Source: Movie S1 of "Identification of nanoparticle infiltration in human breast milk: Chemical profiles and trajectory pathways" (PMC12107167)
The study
The authors characterise particles isolated from human breast milk samples, then give labelled silica (SiO2) nanoparticles to female ICR mice by mouth or airway and use imaging and milk measurements to ask where the particles go.

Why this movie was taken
It is part of the live imaging of mammary tissue after oral dosing. A lactating mouse received FITC-labelled SiO2 particles by intragastric administration (14 mg/kg in the methods). Under isoflurane anaesthesia, the tissue of the fourth mammary fat pad was exposed through an incision and filmed by intravital confocal microscopy, about 120 min after dosing. Evans Blue was injected into the tail vein for vascular contrast, presumably the red channel; FITC, the particle label, is presumably green (the colours are not stated). Single panel; BV marks a blood vessel. No clock or scale bar is visible in the frames supplied; frame interval and playback speed are not given.

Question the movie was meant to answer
After oral dosing, is any particle signal seen in or around the blood vessel, and if so, where is it and how does it behave over time?

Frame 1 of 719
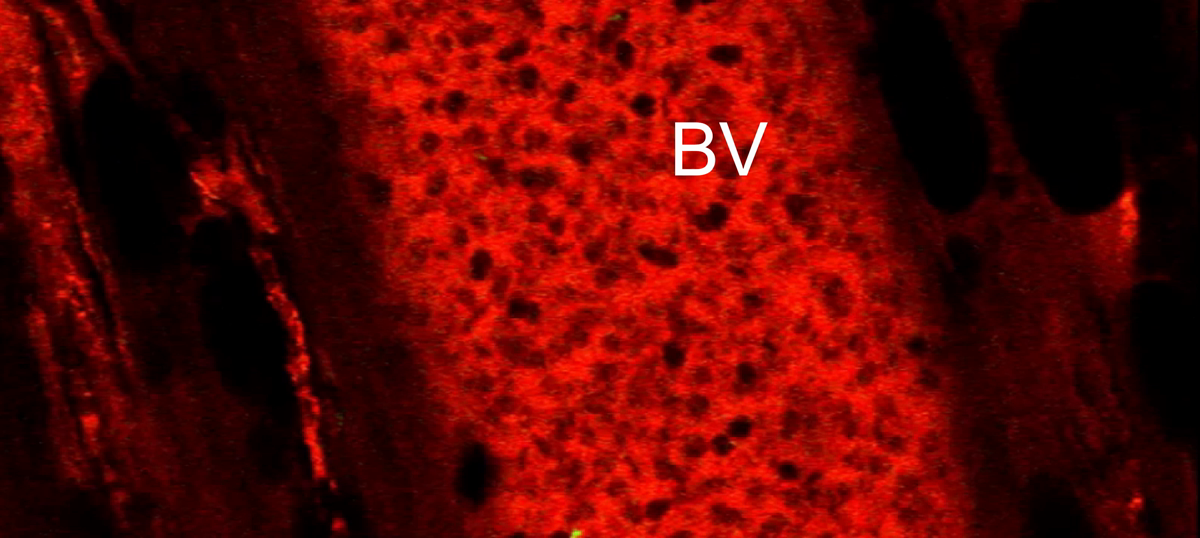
A large blood vessel runs through the exposed mammary fat pad of a lactating mouse, carrying blood that supplies or drains tissue engaged in making milk. Evans Blue binds plasma albumin, so plasma fills the lumen with signal, while the many small dark bodies are blood cells that exclude the dye; by number and size most are probably erythrocytes, some seen edge-on or stretched by motion during the scan. The large, smooth, dark ovals outside the vessel are probably adipocytes, whose lipid droplets exclude the dye. Bright strands between them may be small vessels or dye-binding connective tissue. The dye stays much stronger in the lumen than in the dim bordering tissue, so the vessel is largely retaining its albumin, though one frame cannot rule out slow leakage.

The experiment asks whether swallowed silica particles have crossed the gut and reached this circulation. About two hours after dosing, presumed FITC signal is sparse: one compact spot lies within the lumen at the lower edge of the field, with fainter flecks near the upper end. These could be particle clusters, free or carried by cells, but released FITC or autofluorescence is possible. Whether they travel with blood or adhere to the wall requires later frames.

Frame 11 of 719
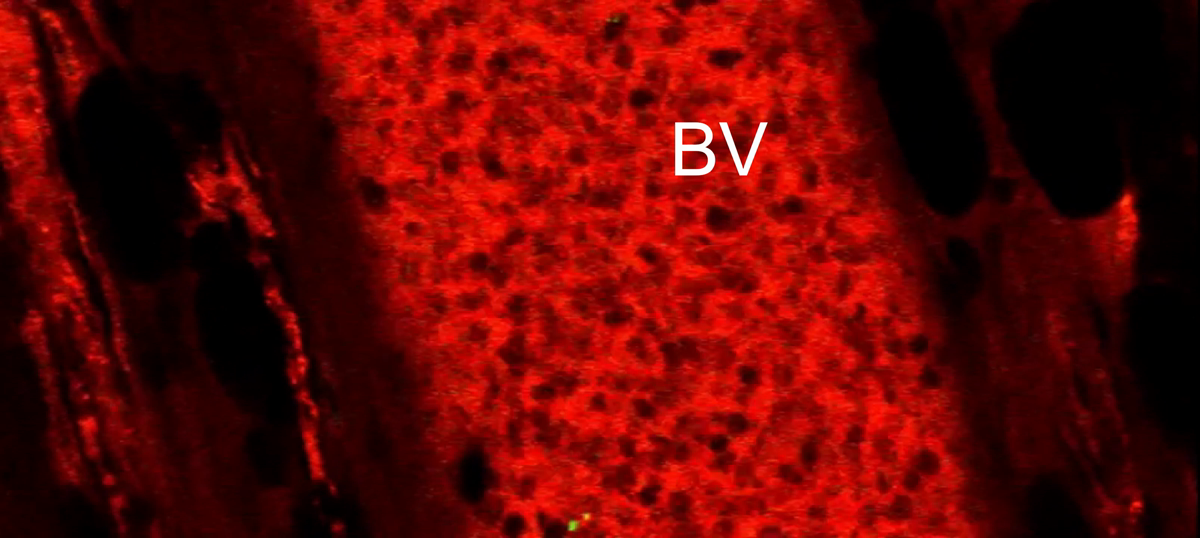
Blood streams through this vessel toward the upper end while a minority of cells stay put. The fainter dye-excluding bodies shift together by close to three cell diameters from one new image to the next, but several of the darkest keep their places, including one just below the BV label and a close pair farther down the lumen. The held cells are probably leukocytes or erythrocytes in contact with the vessel wall, which would fit a focal plane near the endothelium; sluggish flow cannot explain them, because neighbours in the same plane stream past. With the frame interval unknown, flow speed cannot be given in real units.

The main FITC spot behaves like the held cells: it moves only about a third of a diameter at the lower edge while neighbouring cells change, so it is probably attached to endothelium or to an arrested cell rather than carried freely. The faint fleck near the upper end also persists. A second small spot appears beside the main one by the end, and could be a new arrival, part of the same cluster, or signal brought into focus by slight tissue motion. Evans Blue shows no obvious new leakage.

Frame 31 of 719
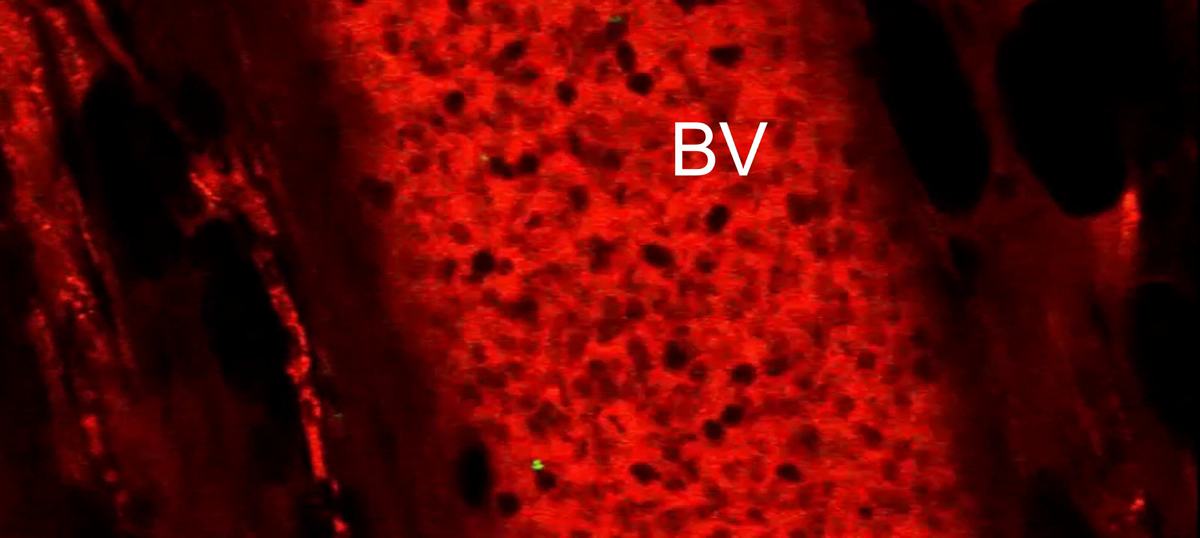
The main FITC signal is not arrested, as I suggested earlier: it creeps along the vessel axis toward the upper end, covering nearly three blood-cell diameters at roughly a fifth of the speed of the blood around it. Tissue drift cannot explain this, since the cell below the BV label holds its place; the close pair farther down creeps the same way by just over half a diameter, so it is sliding slowly too. The lag fits a particle cluster dragging along the endothelium or carried by a crawling or rolling leukocyte; a dark cell lies beside it, but their relative positions shift, so carriage remains a guess. The small companion spot leaves it behind early, moving almost four diameters per new image, slightly faster than the average blood cell, until it is lost. It is therefore probably loose material carried by plasma.

More dark cells now stay in place, suggesting increasing wall contact, although a small focal shift could also reveal them. The uppermost fleck persists, and a second faint fleck now rests in the upper lumen beside a held cell. Evans Blue stays mostly in the lumen. A very faint fleck outside the vessel is too weak to show particle exit.

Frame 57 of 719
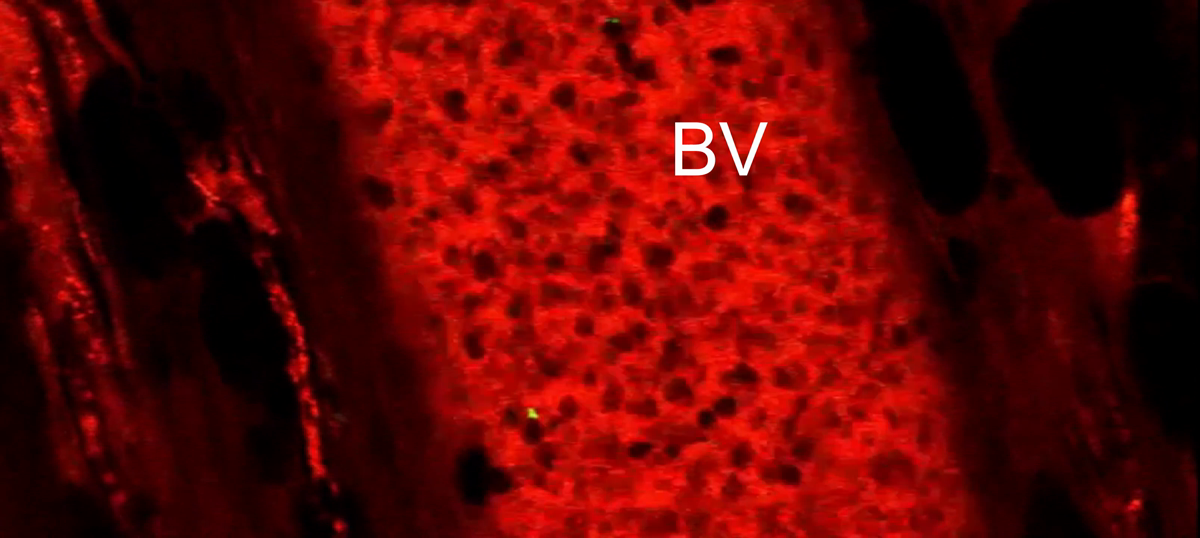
The brightest FITC-positive material is now probably riding on or in a single cell that creeps along the vessel wall at about a tenth of the speed of the blood. The spot and the dark, dye-excluding cell just behind it advance together toward the upper end by about two cell diameters, staying in contact while fainter blood cells stream past. The close pair nearby creeps only about half a diameter. This strengthens the carriage I called a guess at frame 31.

The signal swings only slightly, from beside the cell's front to directly ahead of it. A cell rolling freely over this distance should have carried a surface spot roughly half a turn, so crawling or sliding fits better. A wall-held leukocyte, perhaps a neutrophil or monocyte, is the likeliest carrier, but without a cell marker, a cluster stuck to a dragging cell remains possible.

A second dark cell, without FITC signal, also creeps the same way until it touches the large dark oval at the vessel edge, so slow movement does not require particles. The upper fleck stays put, and neither Evans Blue nor FITC clearly leaves the vessel.

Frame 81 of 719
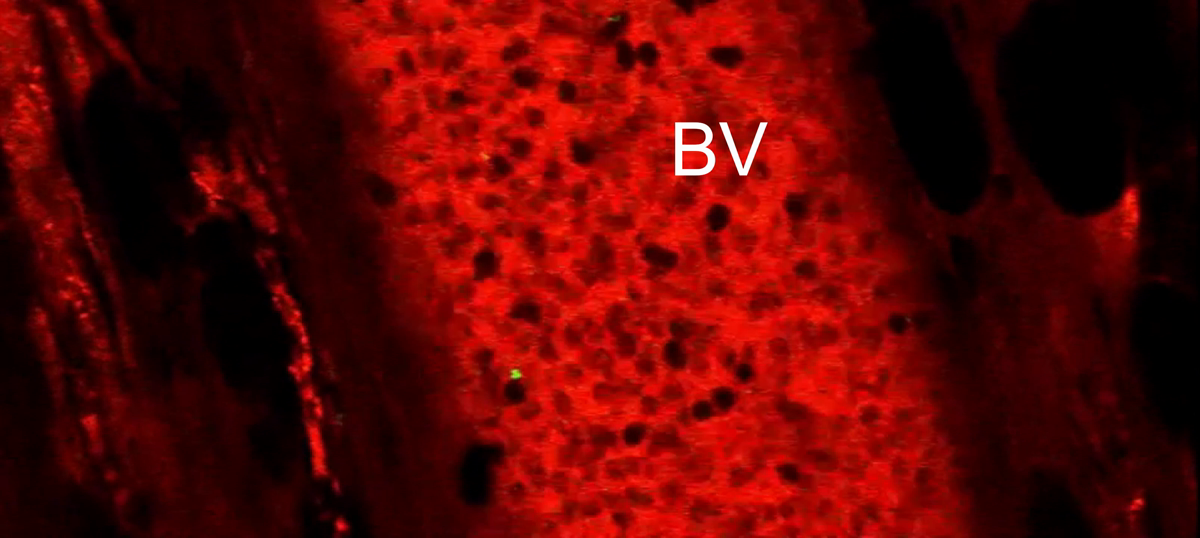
The cell that probably carries the FITC material keeps gliding along the wall at an almost constant pace. It covers close to two cell diameters toward the upper end, still less than a tenth of the speed of the blood, on a path nearly parallel to the vessel edge. The compact signal stays at its leading side throughout, which is the downstream side. Such sustained pairing without rotation strengthens crawling or sliding over rolling, although a crawling leukocyte would usually change speed and direction more.

Another dark cell, below the close pair and without FITC, creeps the same way less than half as fast, so wall-associated cells differ in how strongly they are held. Several more dark cells appear and then keep their places, which suggests growing adhesion, perhaps provoked by surgery or anaesthesia, though a small focal shift could mimic it.

The second, fainter fleck in the upper lumen, already there at frame 31, brightens again without moving. It lies beside a held cell, so it is possibly trapped particles. Neither dye clearly leaves the vessel.

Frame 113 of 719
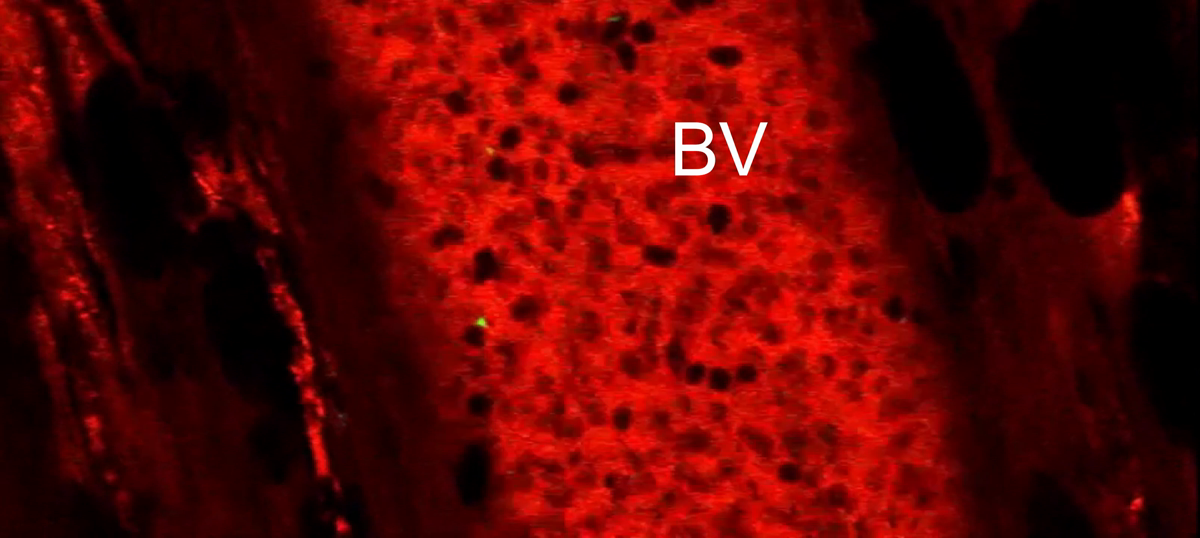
Slow travel toward the upper end now involves several wall-associated cells, so movement of the FITC-positive cell probably reflects shared forces rather than a particle effect. The presumed carrier advances another two to three cell diameters at under a tenth of blood speed, with the signal still on its leading side. Its path angles more toward the vessel's edge.

The close pair speeds up: one cell slides about one and a half diameters and its partner under one, until they line up with a third that stays. Another FITC-negative cell draws away from the large dark oval, probably the one that reached it earlier. The cell below the BV label remains fixed, ruling out drift. All these cells move with the blood. Crawling neutrophils on cultured endothelium went against the flow about as often as with it (PMC10503216), so a uniform downstream direction favours drag on weakly attached cells, though crawling remains possible.

Meanwhile a much fainter FITC spot crosses the lumen from the lower part of the field to the upper end at about the speed of blood cells, so some signal is loose in plasma. The upper flecks persist, and neither dye clearly leaves the vessel.

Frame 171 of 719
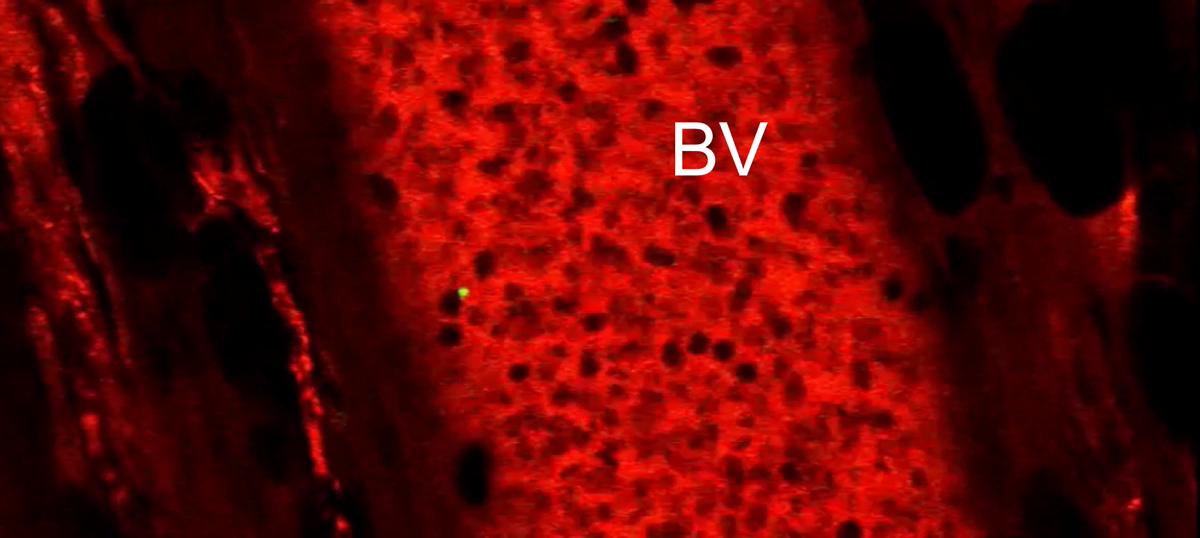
The presumed FITC carrier is now gripping the vessel wall more strongly than its neighbour. It advances only about one and a half diameters toward the upper end, about 3% of blood speed, while the FITC-negative cell behind it covers about three and closes most of the gap between them. Blood speed barely changes, so the carrier's slowing is its own. Firmer adhesion, or slower plasma nearer the wall, probably explains it; a particle effect cannot be inferred from one cell.

The signal shifts slightly from the carrier's front toward its lumen side, too little for free rolling. In the chain farther down, two cells slide about one diameter together, leaving their outermost partner fixed.

The second upper fleck, held beside a fixed cell since about frame 21, lets go early in this interval: its signal moves off toward the upper end by up to about three diameters, then is gone and does not return to its place. Lodging of this material is therefore reversible, probably because its few bonds broke under plasma drag. The uppermost fleck stays put at steady strength, and neither dye clearly leaves the vessel.

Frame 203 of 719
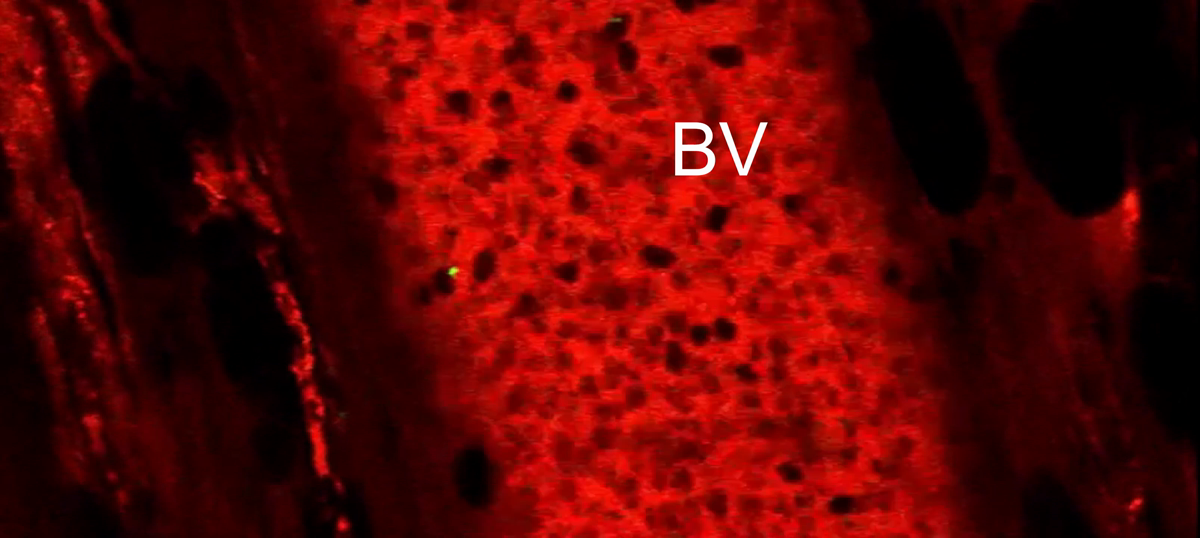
The FITC-negative follower has caught the presumed carrier and slid around its wall side, which makes stronger adhesion of the carrier the better explanation for its lag. The follower covers about two cell diameters while the carrier covers about one. Because the faster cell is now nearer the vessel edge, the slower plasma I suggested at frame 171 explains the lag poorly. The carrier also passes the wall side of a fixed dark cell, so contact among cells may be steering or slowing both, though no collision is clear.

The FITC spot swings back from the lumen side toward the carrier's front. That reversal argues further against steady rolling and fits material held by a crawling or dragged cell.

In the chain, the leading cell of the pair slides about one diameter and its partner about half, while the cells on either side stay put, so grip varies from cell to cell. The uppermost fleck persists in place, and neither dye shows clear new leakage.

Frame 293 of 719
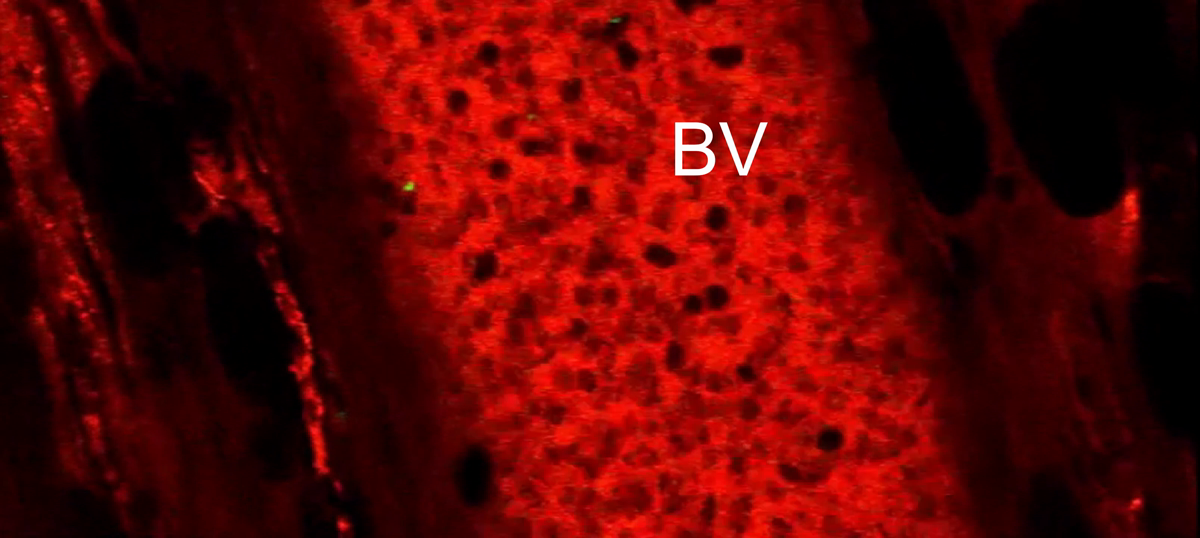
The main particle signal stays with a slow, wall-associated cell. The compact FITC spot advances about four cell diameters toward the upper end and nearer the vessel edge, at about a twentieth of blood speed, always on its carrier's leading side. Holding one face forward over that distance makes free rolling very unlikely. Other material is loose: early on, a faint FITC spot passes the carrier and runs to the upper end at the speed of the blood.

The follower does not overtake. It covers roughly three diameters and drops slightly behind, which weakens my inference at frame 203 that the carrier is simply the more firmly attached. Grip probably fluctuates as adhesion bonds break and re-form. By the end the carrier slows beside a cell that has been fixed at the vessel edge from the start.

FITC-negative cells share the motion: one low in the lumen and one near the upper end each glide two to three diameters, and the chain's sliding pair moves just over one. Fixed cells between them rule out drift, so particles are not needed for this behaviour.

The faint fleck outside the vessel persists beside a dye-bright strand without visibly moving. It could be deposited particles or autofluorescence, and no exit was seen.

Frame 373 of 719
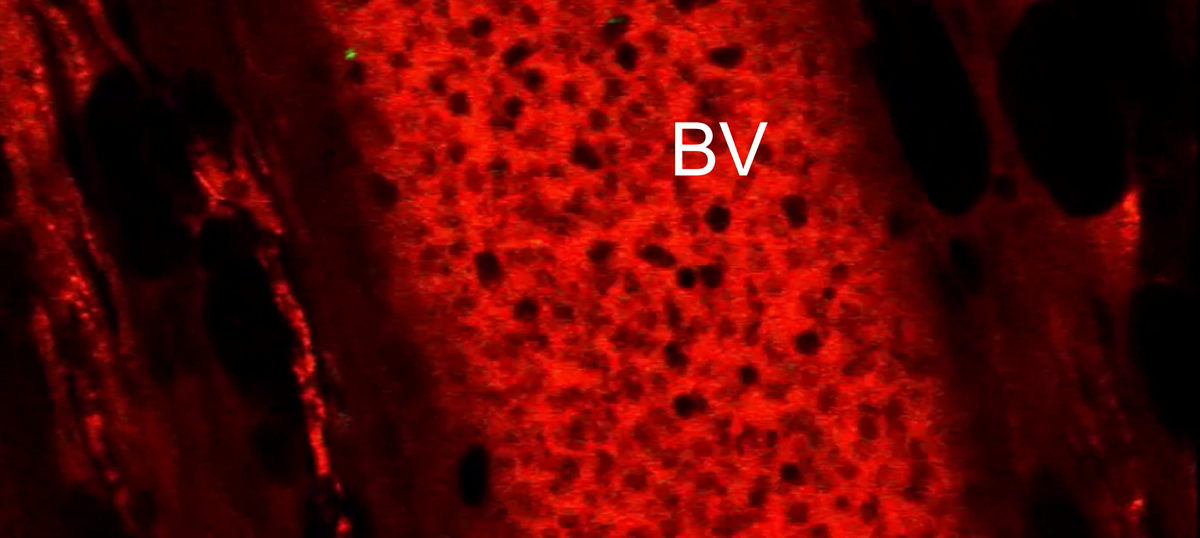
The presumed FITC carrier loosens its hold on the vessel wall, hops along it, then grips again. It hardly moves at first, pressed beside a cell fixed at the vessel edge, then covers about five cell diameters toward the upper end in roughly a third of the interval, most of it in three successive images, before it nearly stops at the edge. At its fastest it reaches about half the speed of the blood, against a few percent before. Blood speed shows no lasting surge, and a FITC-negative cell low in the lumen glides about four diameters throughout, so flow does not explain the hop. Adhesion bonds probably broke, plasma swept the cell forward, and new bonds caught it; in flow chambers, loss of a single load-bearing tether makes a rolling neutrophil jump forward (PMC4928115).

The FITC spot dims mid-hop but is again at the carrier's leading side afterward, if this is the same pair. The follower reaches the fixed edge cell and can no longer be told from it.

Another FITC-negative cell enters from below and glides similarly, and a faint FITC spot crosses the lumen at blood speed. Firm arrest can precede leukocyte exit in inflamed vessels, but no crossing is seen here.

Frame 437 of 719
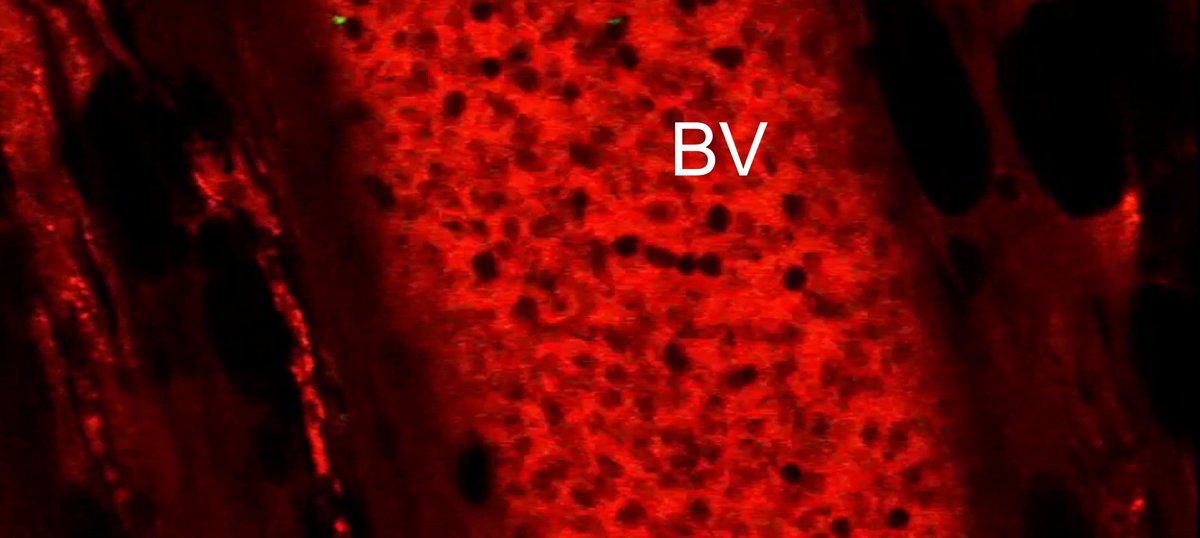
Adhesion along this vessel differs from cell to cell, and the gaps in speed between neighbours are now the clearest evidence for that. The FITC-negative glider covers about seven diameters toward the upper end in uneven steps. It touches a fixed dark cell and slips around it without displacing it, and ends beside the chain, making a row of four. Another FITC-negative cell nearby creeps under three diameters, while the sliding pair shifts only about half. Weak bonds under shared plasma drag fit this range. Contact between cells may help gather leukocytes into the row, but one arrival could be chance.

The presumed FITC carrier was pausing at frame 373 rather than firmly arrested: it starts slowly, then speeds up, advancing well over one diameter along the edge. It speeds up while the blood around it slows by about a fifth, so weakening bonds explain this better than stronger drag. The FITC spot swings from the carrier's front toward its wall side, a partial turn that could reflect limited rotation, or material shifting on or in the cell. The fixed cell at the vessel edge stays put, and a dark cell, possibly the earlier follower, becomes visible ahead of it. The uppermost fleck remains trapped, and neither dye clearly leaves the vessel.

